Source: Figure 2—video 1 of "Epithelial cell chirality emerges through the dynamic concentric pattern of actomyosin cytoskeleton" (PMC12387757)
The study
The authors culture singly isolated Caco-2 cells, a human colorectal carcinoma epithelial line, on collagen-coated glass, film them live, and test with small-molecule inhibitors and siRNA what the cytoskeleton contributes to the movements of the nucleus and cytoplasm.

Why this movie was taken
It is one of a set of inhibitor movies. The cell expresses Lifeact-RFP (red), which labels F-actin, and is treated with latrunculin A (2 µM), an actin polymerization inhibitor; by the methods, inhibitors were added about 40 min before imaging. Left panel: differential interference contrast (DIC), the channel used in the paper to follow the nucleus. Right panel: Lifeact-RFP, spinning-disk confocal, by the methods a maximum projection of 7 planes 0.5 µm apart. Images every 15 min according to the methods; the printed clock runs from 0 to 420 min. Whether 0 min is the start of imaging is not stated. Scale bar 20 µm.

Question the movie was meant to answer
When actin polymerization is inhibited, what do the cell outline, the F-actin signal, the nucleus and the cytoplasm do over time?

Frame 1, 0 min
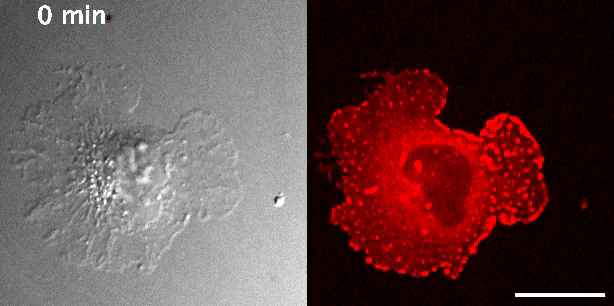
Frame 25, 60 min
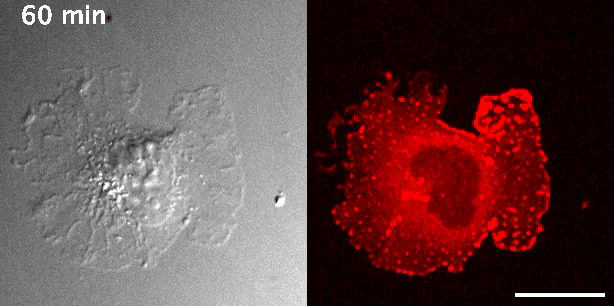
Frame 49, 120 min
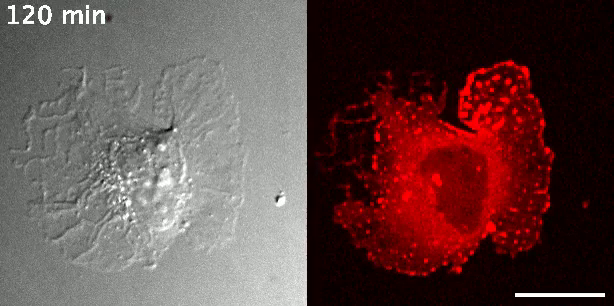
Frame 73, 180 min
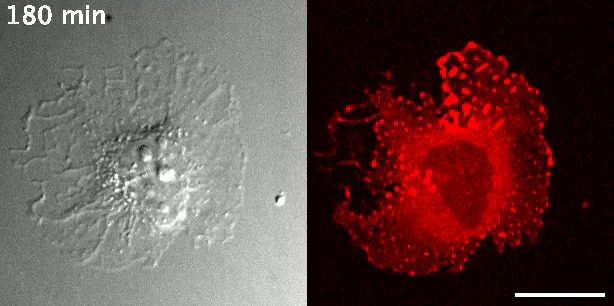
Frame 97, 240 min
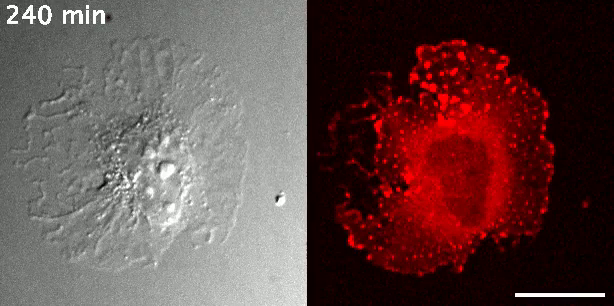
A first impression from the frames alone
A straight, continuous Lifeact line survives along the concave edge under latrunculin. Seen: elsewhere Lifeact is mostly puncta and beaded rims, but the cleft floor carries a thin, smooth, nearly straight line roughly 8-10 µm long. It is segmented at first, most cable-like from about 45 to 120 min, and breaks up as the lobe reaches it at 135 min. Established: concave epithelial edges between attachments commonly carry contractile actin bundles. Inference: this may be a slowly turning bundle under tension that resists monomer sequestration, in a cell that otherwise lacks arcs. If so, edge curvature or tension would decide which actin survives, and 'no organised actin' would be too strong a description of this treatment.

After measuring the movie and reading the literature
One smooth actin-marker line at a still edge
In the one cell filmed with an actin-blocking drug, a single inward-curved edge beside the nucleus keeps a smooth 9-11 µm line of actin marker for about two hours while the cell's other still edges are beaded, but other inward-curved edges are beaded too, so curvature alone does not explain it and the cause is untested.

This is one line in one cell, in the only latrunculin movie. Whether it is F-actin, carries myosin, is tense or turns over slowly cannot be tested from the movie.

What is seen: the floor of the cleft beside the nucleus carries a thin Lifeact line at all nine time points from 0 to 120 min, with a chord of 9-11 µm. It is broken once at 0 min and is overrun by the lobe at 135 min. It is a shallow arc and hardly moves. It is a real ridge with a dimmer band behind it.

Is it special? Partly. From 15 to 105 min it is smoother than at least 92% of windows on other still edges, and still edges backed by equally bright cytoplasm are beaded. At 120 min this distinction weakens. My first explanation, that a quiet, brightly backed edge is simply smooth, therefore failed: in this cell quiet edges are more beaded than moving ones. But the line is not the only smooth edge. The advancing convex rim of the lobe is as smooth and stands out more, and the lower cleft has a similar line early on. Half or more of the line's pixels are clipped at most early times, which flatters smoothness, and clipping could not be matched among quiet edges. Its excess over the cytoplasm is below that of most of the rim.

The proposed rule, that concave curvature decides which actin survives, came out against the test. Other still concave stretches are as beaded as still convex ones, and concave edges have less excess Lifeact overall, though bright cytoplasm biases that measure. Tension is untested; the edge shows no inward contraction.

Dark DIC shading indicates a steep margin here, so edge-on projection contributes. A concave edge beside the nucleus in one nocodazole cell, measured the same way, has only a faint line, which argues against geometry alone, in a different cell. I therefore favour a continuous actin-rich edge structure (about 75%), split between thick cortex (40%) and a tensed bundle (35%), with projection and clipping at about 20%.

The source paper says only that the periphery became rough and rotation stopped; its Figure 2A shows the line unremarked. The nearest paper opened, on HeLa cells in latrunculin, saw a concave edge straighten as its fibres detached. What is left as new is one still concave edge that kept a smooth line for two hours. A second latrunculin cell with phalloidin and myosin staining at unsaturated exposure would decide whether it matters.

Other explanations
(a) Tensed actomyosin bundle resisting latrunculin (about 35%, included above). For: continuous arc between two lobes, already there in the first image and lasting 2 h, an exception among quiet edges; concave arcs carry myosin II in U2OS cells. Against: no inward contraction, still or slightly outward; a published LatA example has a concave edge straightening as stress fibres detach; no tension data. (b) Projection of a fold or steep wall plus display clipping, without actin enrichment (about 20%). For: DIC shading, 7-plane maximum projection, clipping; peak/dip in the nocodazole cell is 1.20 against a clipped 1.30 here. Against: weaker line in nocodazole, though that is one different cell. (c) A rule that concave curvature decides where actin survives (about 5%). Against: other quiet concave windows are no smoother (CV 0.29, n=42) and have less excess (51) than quiet convex ones (0.27, n=113, excess 65; a check, overlapping windows). Along the whole contour, concave excess was 42, 38, 34, 40, 22 against convex 79, 71, 56, 100, 72 at 0, 30, 60, 90, 120 min. Bright cytoplasm biases excess downward at concave edges.

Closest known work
Nearest: PMC5070803 (opened): HeLa cells in 0.2-0.8 µM LatA lose stress fibres and form actin nodes; in one Lifeact example the concave edge straightened as attached stress fibres detached. Same: nodes or puncta, Lifeact followed at a cell edge in latrunculin. Left as new here: one concave edge that keeps its shape and a smooth line for 2 h in 2 µM, in one Caco-2 cell. PMC8391736 (opened): U2OS concave arcs with myosin II on patterns, formed even without NM IIA; no latrunculin in the passages read. PMC10482382 (opened): actin cables at concave, focal adhesions at convex MDCK colony edges; no latrunculin passage returned. PMC12527913 (opened by keyword; abstract): purse-string-like movement at concave epithelial edges. PMC6432717 (opened): low-dose LatA induces chiral actin in keratinocytes. Nine searches found no report of this line.

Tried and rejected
Splice or drift: images repeat 6 times per time point, no other anomaly found. Pure step edge: rejected, the mean profile has a peak and a dip. Curvature rule: came out against; the same measure gave lower excess at concave edges in control, blebbistatin and three of four nocodazole frames, while detecting bright rims. My own quiet-edge explanation: came out against. Bright backing as sufficient cause: came out against (17 overlapping windows, CV 0.18-0.38), although over all other windows brighter backing does go with lower CV (rho -0.50) and clipping too (rho -0.65). Clip-matched windows (n=24) are as smooth as the line (CV 0.02-0.15, median about 0.10 or below), but all of them move by 1.9 px or more, so clipping could not be matched among quiet edges. Control contours used a simple threshold, with overlaid tracking bars and a masked scale bar. No pre-drug frames exist.

